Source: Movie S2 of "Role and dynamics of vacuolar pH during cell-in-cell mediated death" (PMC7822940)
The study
The authors use keima, a genetically encoded fluorescent pH sensor, to follow pH in cell-in-cell structures, where one cell is enclosed in a vacuole of another (entosis), and ask how vacuolar pH relates to the fate of the inner cell.

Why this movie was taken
It belongs to the basic time-lapse description of keima-expressing cells, by the text human MCF10A mammary epithelial cells, with no drug treatment mentioned. Left panel: merged keima, excited at 440 nm (green) and 550 nm (red), emission 610 nm; in calibration buffers cells look green near neutral pH, orange in between and red when acidic. Right panel: the same field in DIC. Epi-fluorescence microscope, ×20 objective. The printed clock runs from 0 to 1160 min over 59 frames, about 20 min apart. No scale bar is visible. Which cell-in-cell structure is the intended one is not marked.

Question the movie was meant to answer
Does the keima colour of an inner cell change over time compared with its outer cell and neighbouring cells, and what state is the inner cell in?

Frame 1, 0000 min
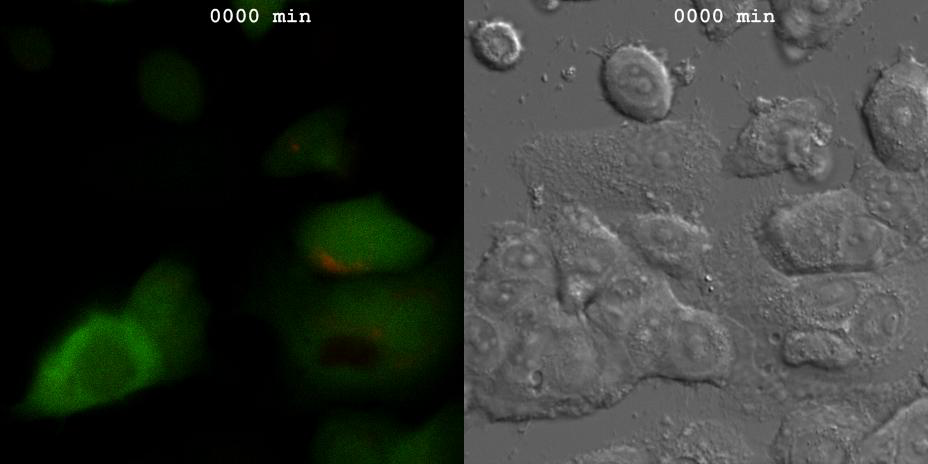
In entosis, a living epithelial cell invades its neighbour and ends up inside a vacuole of that host. In other work, the host's autophagy proteins lipidate LC3 onto the vacuole membrane, lysosomes fuse with it, and the inner cell is acidified, killed and digested, although some inner cells survive, divide or escape (PMC9102690). Keima resists lysosomal proteases (PMC7279612) and reports pH through its excitation ratio, so the experiment asks whether and when an inner cell's signal departs from that of its host and neighbours.

Most keima-expressing cells here hold a near-neutral cytosol, at very different expression levels, and three of them may be hosts. A broad, flat cell with two apparent nuclei and a dim neutral signal encloses a compact, bean-shaped body in a sharply bounded compartment. That body has lost the neutral signal and keeps only a faint acidic one, so it is probably an inner cell already dead and partly degraded; its faintness could also mean low expression. The two host nuclei fit the division failure reported in entotic hosts (PMC5505699), but do not prove it. The adjoining cell is neutral with an acidic cluster along one edge, probably lysosomes or autolysosomes containing keima; DIC leaves open whether it holds another cell. The brightest keima cell surrounds a large, round, dimmer body with a neutral ratio, which could be a low-expressing inner cell or a nucleus.

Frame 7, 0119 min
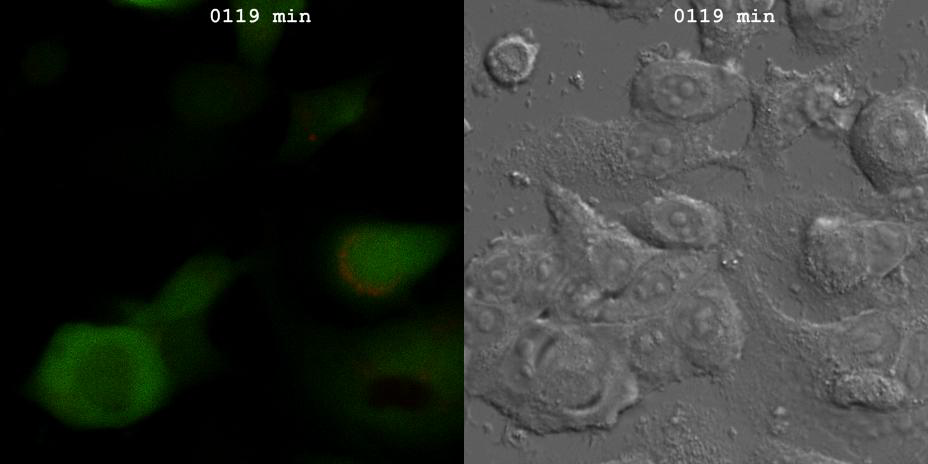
The brightest host now looks like a true cell-in-cell structure. Its large, round, dimmer body becomes sharply outlined as curved clefts open beside it in DIC from about 79 min and widen by 119 min. This fits a low-expressing inner cell rounding up in a loosening or fluid-filled vacuole better than a nucleus. Its keima ratio stays close to the host's, so there is no sign of acidification, although host fluorescence above and below could mask its own.

Neither of the other two candidates changes pH class over these two hours, while the hosts stay motile. The bean-shaped body remains faintly acidic and travels with its dim neutral host, keeping about the same size, so the host probably holds it in a mature lysosomal vacuole where digestion is slow.

The adjoining cell rounds up at one end, and its acidic cluster spreads from a compact patch into a crescent around a neutral centre. Microtubule motors probably repositioned existing lysosomes or autolysosomes; the neutral interior argues against bulk acidification, but a live inner cell there remains possible. General dimming between frames probably reflects bleaching, focus or cell spreading, not pH.

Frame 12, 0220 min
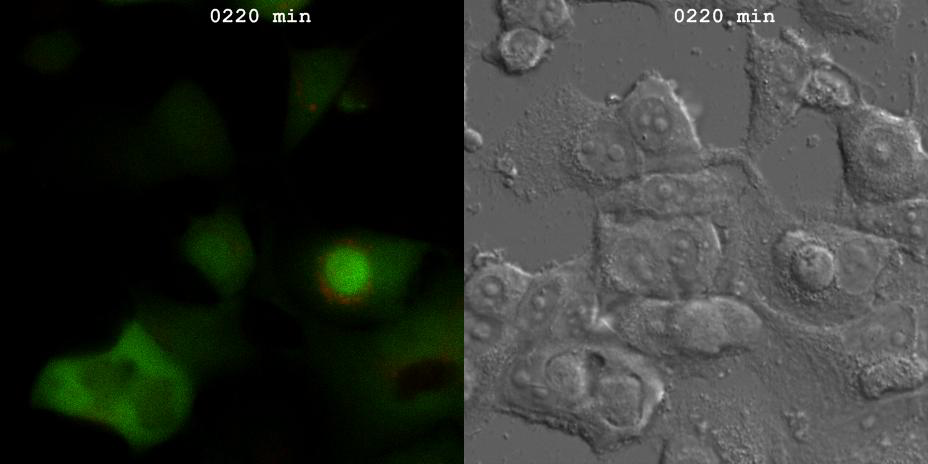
The inner cell of the brightest host divides inside its vacuole. A straight plate, as of aligned chromosomes, crosses the rounded cell in DIC at 139 min; it is furrowed by 179 min, and by 199–220 min two rounded daughters sit apart with a fluid-filled cleft between them, matched by two dim regions in host keima. It was therefore alive while enclosed, and both daughters stay near neutral. Division of an internalized cell is uncommon, reported for 0.8% of inner cells in MCF10A (PMC9102690). The host's own nucleus stays intact beside the vacuole. A free neighbour rounds and cleaves over similar times, so the culture is proliferating.

The adjoining cell now clearly holds an inner cell, resolving the earlier doubt. Between 159 and 179 min its neutral core contracts abruptly into a refractile sphere beside the host nucleus, and neutral keima becomes brighter there. Shrinkage probably concentrated the sensor. Condensation may begin apoptosis-like death, but rounding of a living cell remains possible. Keima shows no bulk acidification, so collapse precedes any such drop. The acidic crescent hugs the sphere, consistent with host lysosomes gathering at the vacuole or an acidified rim, whose fusion cannot be judged here. The bean-shaped body remains faintly acidic.

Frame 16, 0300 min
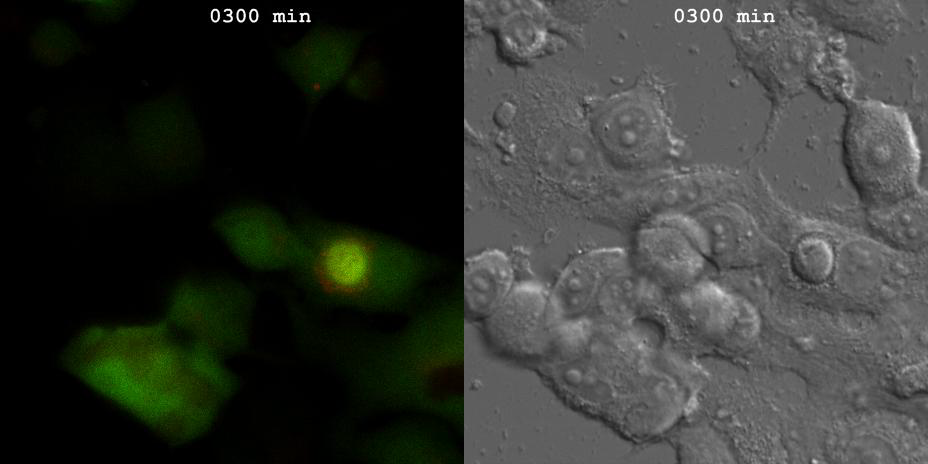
The condensed inner cell now begins to acidify in bulk while its host stays neutral. Its keima remains neutral until 240 min, its excitation ratio about doubles by 260 min, and it is clearly intermediate by 300 min, with no matching step in the other neutral cells. The drop thus trails the collapse by roughly 60 to 100 minutes. A ratio change across the whole sphere fits proton entry into the corpse after lysosomes fused with its vacuole, with V-ATPase probably driving it. DIC shows a smooth, refractile sphere with a sharp rim, and its width slowly shrinks. The acidic granules still border it, so they may supply the acid, though fusion itself is not resolved. Overlying host lysosomes could add some signal, but not easily such an even shift.

In the brightest host, the fluid clefts around the two daughters close by 240 min and the daughters flatten against each other and the vacuole wall. Host keima still shows a dim region for each, and folded boundaries remain in DIC at 280–300 min, so the loss of clean outlines means spreading inside the vacuole rather than escape. Both regions take on a slightly more acidic haze, which may be the first pH change around them. The bean-shaped body stays faintly acidic.

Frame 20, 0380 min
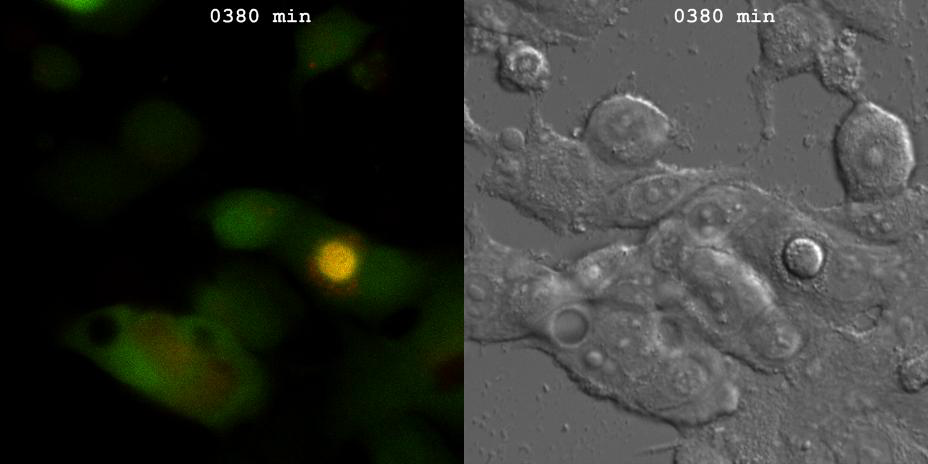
The enclosed corpse now acidifies decisively, and abruptly. After the first shift its keima relaxes part of the way back toward neutral by 340–360 min, then drops across the whole sphere between 360 and 380 min, when its excitation ratio rises about 2.6-fold while the host cytosol stays neutral. Acidification therefore comes in at least two steps with a partial recovery between them. Such a sudden, uniform drop suggests a barrier failed: either lysosomes fused with the vacuole in a burst, or the corpse's plasma membrane broke and let acid from an already acidic vacuole reach its keima. The acidic granules still surround the sphere, which is now about 14% narrower than at 240 min and more refractile, so it probably loses water as it acidifies.

The brightest host develops small keima-free vacuoles by 340 min and a large, smooth one by 380 min, probably fluid-filled. Its acidic haze resolves from 340 min into two regions, one near a round, nucleus-like body in DIC. Their number and position match the two daughters seen earlier, so both are probably acidifying together; host lysosomes clustered above them remain possible. The bean-shaped body remains faintly acidic.

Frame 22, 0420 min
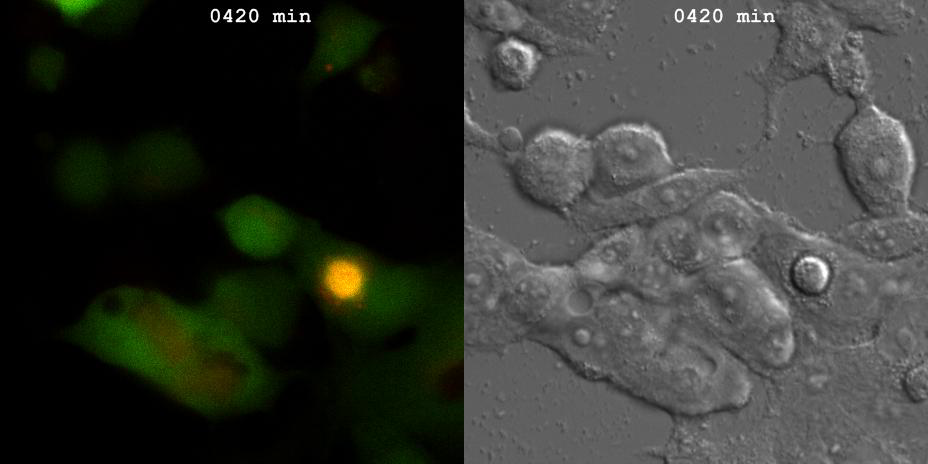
The enclosed corpse reaches its lowest pH. Its keima shifts a little further at 400 min and then holds at 420 min, with the acid-excited signal near the display limit, so any additional fall would be hidden. The sphere is also at its narrowest, about one sixth narrower than at 240 min, and at its most refractile, as if water left while acid entered. The host cytosol stays neutral. V-ATPase probably keeps supplying protons against leakage and the corpse's buffering. The acidic granules around it thin to a patch on one side, as expected if lysosomes are fusing into the vacuole, although dispersal or focus could also explain this. The corpse is still intact in outline, so acidification precedes any visible breakdown.

In the brightest host, the large vacuole shrinks, perhaps by losing fluid, and a smaller one disappears. A keima-free crescent opens beside one acidic-leaning region, matching a curved cleft around a body in DIC. This favours a low-expressing inner cell in a fluid-filled vacuole, probably one of the daughters, over a simple lysosome cluster, but does not show that the cell is dead. The bean-shaped body remains faintly acidic.

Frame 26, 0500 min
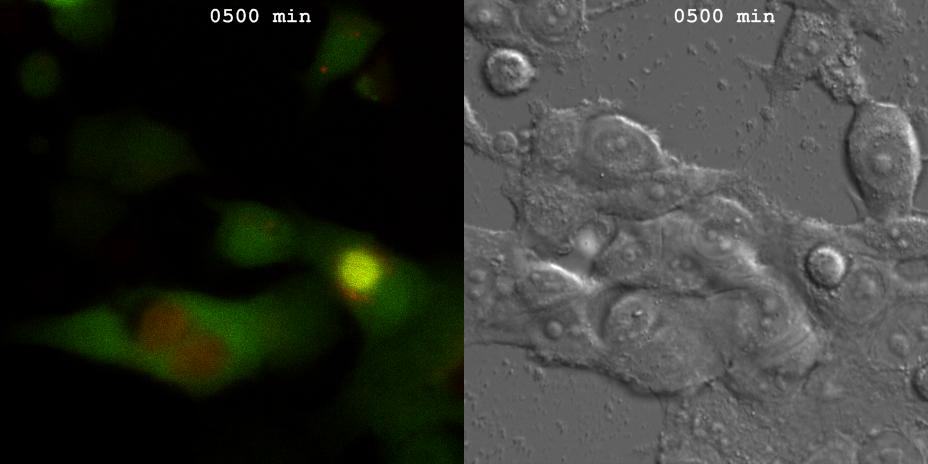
The enclosed corpse loses part of its acidity: its keima stays strongly shifted through 440 min, rebounds toward neutral by 460 min, and holds an intermediate ratio to 500 min. Nearby acidic granules and the other acidic bodies do not rebound, which argues against a field-wide imaging change. The vacuole probably leaks protons or pumps them more slowly, perhaps while its contents buffer or mix; transient membrane rupture is possible but not visible. The corpse remains a sphere that begins to widen slightly and lose refractility, so the pH rise is not evidence of revival.

In the brightest host, the two acidic-leaning regions become rounder and more distinct, and by 500 min lie side by side in neutral cytosol, their acid shift still growing. DIC shows a curved rim around a nucleus-bearing body at one of them. This favours the two daughters of the inner cell in an acidifying vacuole, or one vacuole each, over scattered lysosomes, although overlap still hides their boundaries and viability. The free rounded neighbour divides by 460 min and its daughters respread, so surrounding cells remain healthy.

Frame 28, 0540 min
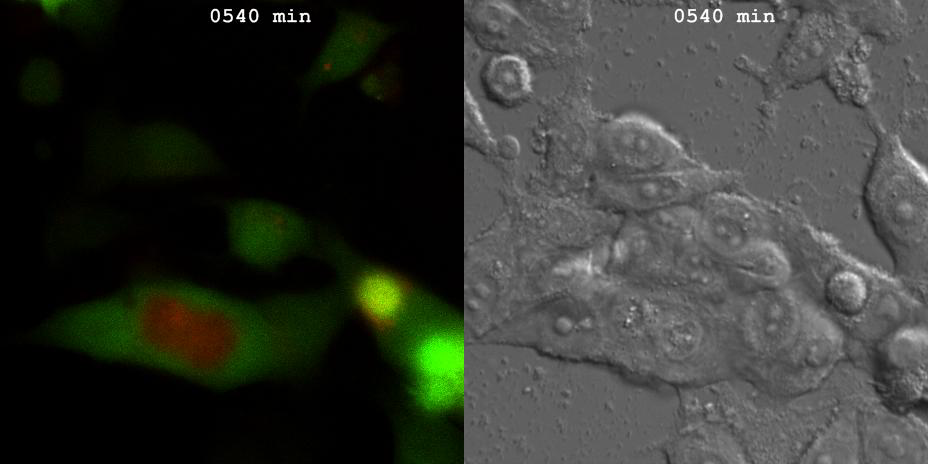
The two daughters in the brightest host acidify further, and fast: the neutral component of their keima fades while the surrounding cytosol stays neutral, so their excitation ratio rises by about 40% between 500 and 540 min. By 540 min the two regions abut as one bilobed area. DIC places two round bodies with nucleus-like outlines there, with refractile granules clustered over one. This favours acidified inner cells beginning to break down, perhaps in touching vacuoles. The host's own nucleus, with its round nucleolus, lies apart from them. Vacuole fusion is not resolved.

The enclosed corpse takes another step toward neutral at 520 min and holds there at 540 min. Its acid-excited signal falls while its neutral signal is unchanged, so this is a pH rise rather than loss of keima, and the sphere keeps its form.

Next to it, the flat, dim host of the bean-shaped body probably contracts. Its broad neutral sheet and visible nucleus disappear between 500 and 540 min as an intensely neutral, rounded, rough-edged cell forms in the same place, which concentrates its keima. Mitotic rounding or distress could drive this, and a different cell moving in is less likely. The bean-shaped body can no longer be followed.

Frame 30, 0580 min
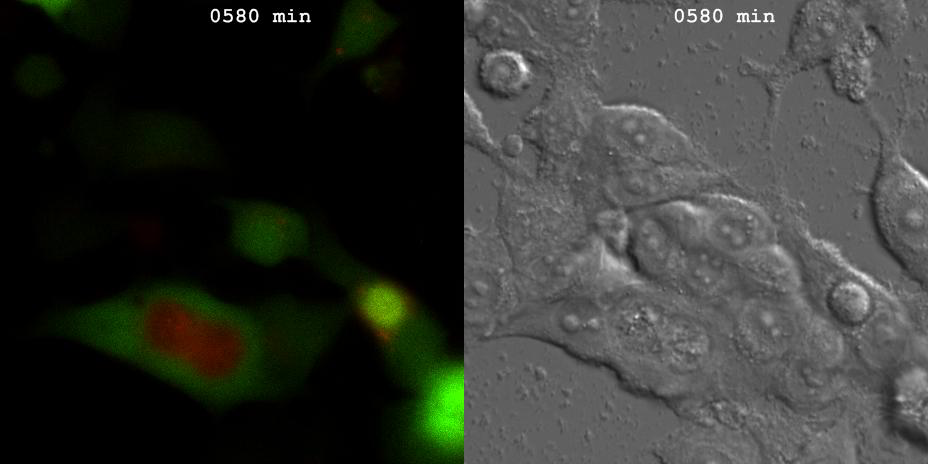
The two enclosed bodies in the brightest host enter a later stage of breakdown. Their keima becomes still more acidic and their contents lose definition while the host cytosol remains neutral. DIC shows the refractile granules of one body joined by coarse granularity in the other, where a smooth, nucleus-like outline was visible at 540 min. This fits lysosomal hydrolases digesting inner cells, and makes overlying host nuclei less likely. The acidic area keeps a waist between its lobes, so the vacuoles have not clearly merged.

The condensed corpse keeps its intermediate ratio and smooth, refractile form, with acidic granules still on its rim. Lysosomes are probably docked there without visibly pushing its pH lower, so acidification and breakdown advance at different rates in the two structures.

A faint acidic spot now coincides with a small refractile body in the cell cluster, perhaps a dying cell or debris. The intensely neutral, rounded cell stays at the field edge without visibly dividing, leaving mitosis versus distress unresolved.

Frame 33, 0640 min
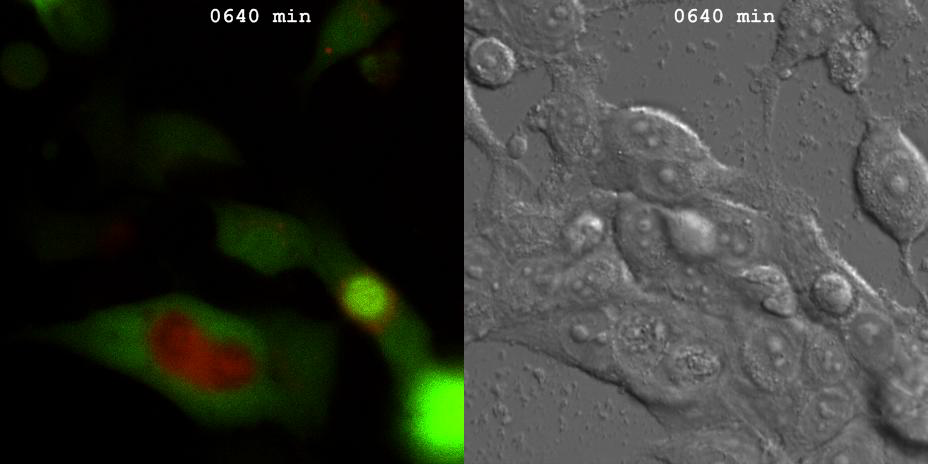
The condensed corpse drifts a little further toward neutral while acidic host compartments surround it more completely. The acidic patch at its edge spreads into a nearly continuous rim by 640 min, but the refractile core becomes slightly less acidic and keeps widening. Host lysosomes have probably redistributed around the vacuole, or the vacuole's thin lumen is acidic; either way, some barrier or buffering seems to keep that acid from the corpse's interior. The shift is modest, and is not evidence of revival.

In the brightest host, digestion of the two enclosed bodies probably continues. Both are more strongly acidic, and by 640 min each granular body looks like a compact remnant within a larger acidic space: the acidic area grows by about 14% from 580 min and its brightest part lies between and beside the bodies. Inner-cell contents and fluid have probably spilled into the vacuole around shrinking nuclei or cell remnants. A waist persists, so one compartment or two cannot be told. Host cytosol stays neutral, with no sign of bulk acid leakage.

The faint acidic spot still moves with its refractile body, now rounder, supporting a dying or engulfed cell over scattered debris. The intensely neutral cell remains at the edge, without visible division.

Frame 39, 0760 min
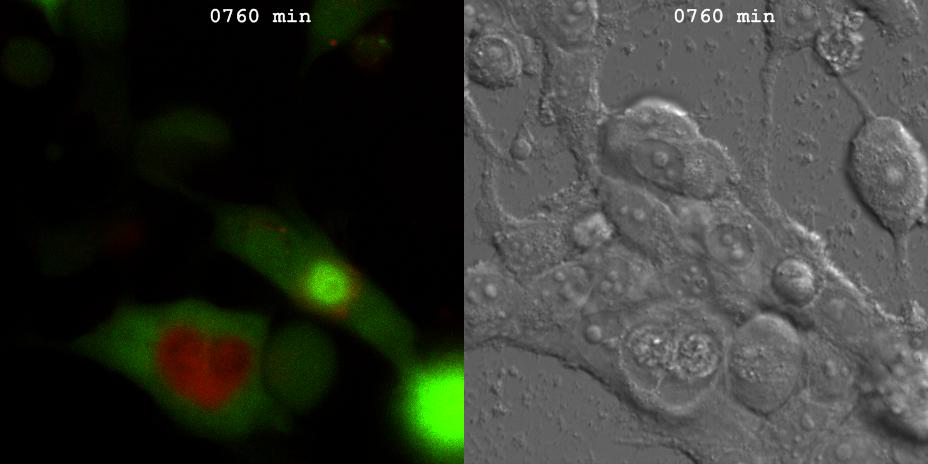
The condensed inner cell loses most of its remaining acid shift. Its keima moves toward neutral from 640 to 760 min, ending close to its host's ratio, while the acidic granules beside it persist but cover less of its edge. Proton delivery probably fails or leakage exceeds it. The sphere is wider than at its acidic peak and less refractile, as if water re-entered while acid left, so nothing shows revival.

In the brightest host, DIC shows both granular bodies inside a smooth, rounded outer boundary, with acidic keima filling the space around and between them and dimmer over them. From 660 min a thin straight line with a refractile dot runs between the bodies and across the fluid to that boundary. The outline is shared, but a partition divides it, as expected if each daughter keeps its own compartment or membrane. The granular bodies are probably the nuclei or condensed remnants of the two daughters, with their released cytosol around them. The host cytosol stays neutral.

The dim neighbour pressed against this host rounds up between 740 and 760 min and loses its nuclear outline. It is probably entering mitosis, and it is not visibly enclosed.

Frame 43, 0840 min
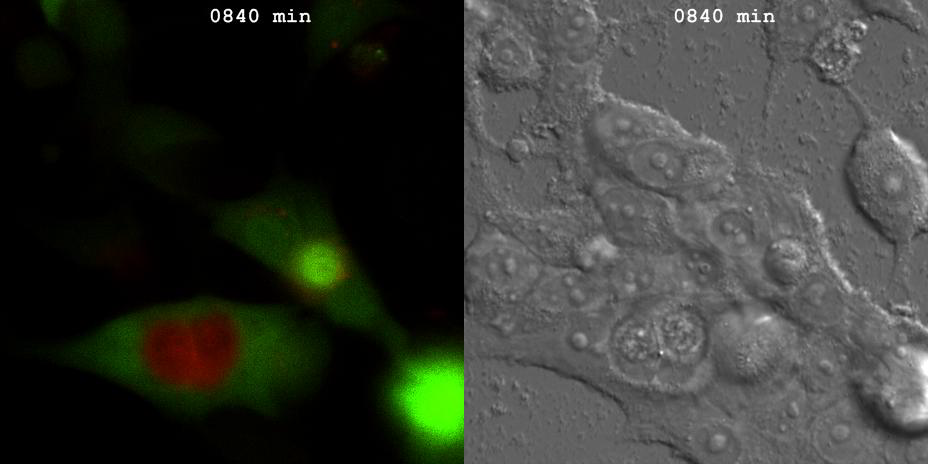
The dim neighbour of the brightest host continues what looks like mitotic rounding. It shrinks into a tight sphere between 760 and 780 min, without a nuclear outline, and pulls back from the cells around it, opening curved clefts in DIC. The host's edge then spreads toward and over it, and by 840 min neutral host keima covers the rounded cell, so cleavage cannot be judged. In other work, cells can enter a neighbour during or just after mitosis (PMC5505699), so entry is conceivable, but overlap alone does not show enclosure. The neighbour stays neutral until its signal is lost in the host's.

In the same host, the acidic compartment keeps about the same area as the two granular bodies draw level with each other and its notch fills out. The line between the bodies, with its refractile dot, becomes sharper, so the contents are still partitioned.

The condensed corpse reaches its most neutral ratio around 800 min and then drifts slightly back toward acid. It keeps its size while its refractile part retreats to one side in DIC, possibly early internal change, with acidic granules still at its rim.

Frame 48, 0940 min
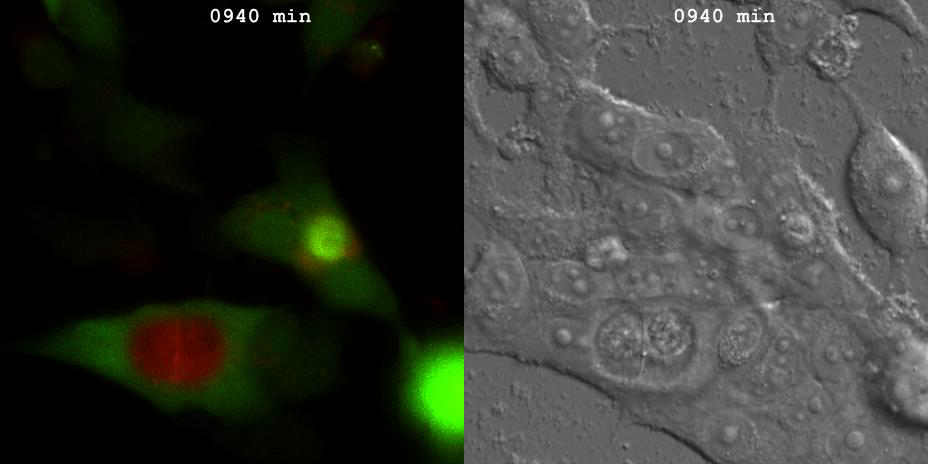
The dim neighbour was not swallowed, and it probably divided. Its dome flattens between 840 and 900 min, and as the brightest host's keima withdraws, DIC shows two nuclei by 940 min where one stood before rounding: an oval one with granules along one side, and a second with several small nucleoli beside it. Host keima hid the furrow, so cleavage itself is not seen. The faint acidic tint lies at the granules, as it did before rounding, and probably marks ordinary lysosomes.

In the brightest host, the two digesting bodies press together and their notch smooths out, but the line between them sharpens and carries brighter, less purely acidic keima. A thin sheet of neutral host cytosol between two vacuoles would explain this, although trapped inner-cell material could too.

The condensed corpse loses optical density without losing its size. Its keima sphere keeps about the same width, while the refractile part in DIC becomes smaller and irregular and its keima develops a slightly dimmer centre, probably as contents break down or redistribute. Its ratio creeps back toward acid, though far less than at 400 min, so some proton delivery may resume from the adjoining granules.

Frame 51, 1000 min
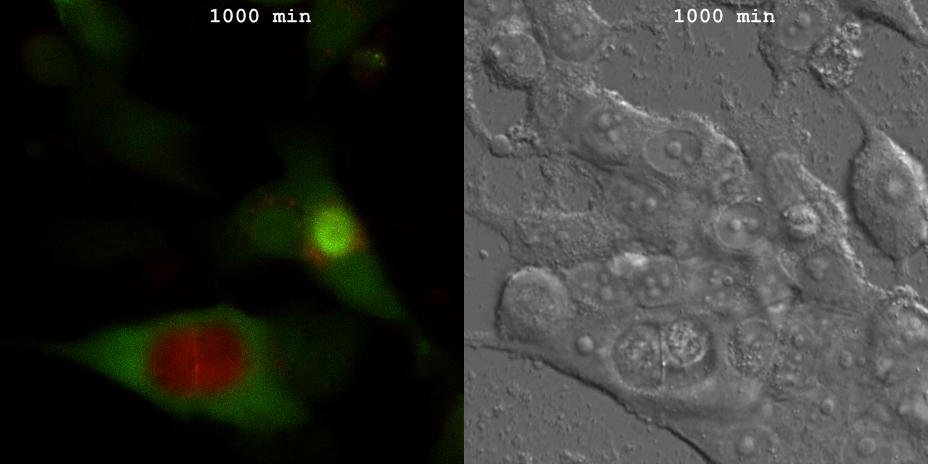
The dim neighbour's division is now clearer: by 980–1000 min a dark cleft separates two dim, neutral cells side by side, each with its own nucleus and granules. The oval nucleus next to the brightest host loses its sharp outline as that daughter flattens, and its faint acidic tint stays with the granules beside it, so it is an ordinary interphase cell rather than degrading material.

The two digesting bodies in the brightest host stay strongly acidic, and their host's cytosol stays neutral, so the compartment still holds its proton gradient. DIC shows one body losing coarse granularity while the other remains compact, as expected if digestion advances unevenly. The line between them persists in both DIC and keima.

The condensed corpse stays only slightly more acidic than its host. Its dim centre persists, but the change is small, and DIC still shows a compact core. Acidic granules gather into two patches against it with little effect on its pH.

An almost keima-free cell beside the brightest host rounds up from 960 min and loses its nuclear outline by 1000 min, probably entering mitosis. The intensely neutral cell almost leaves the view between 980 and 1000 min without having divided in view.

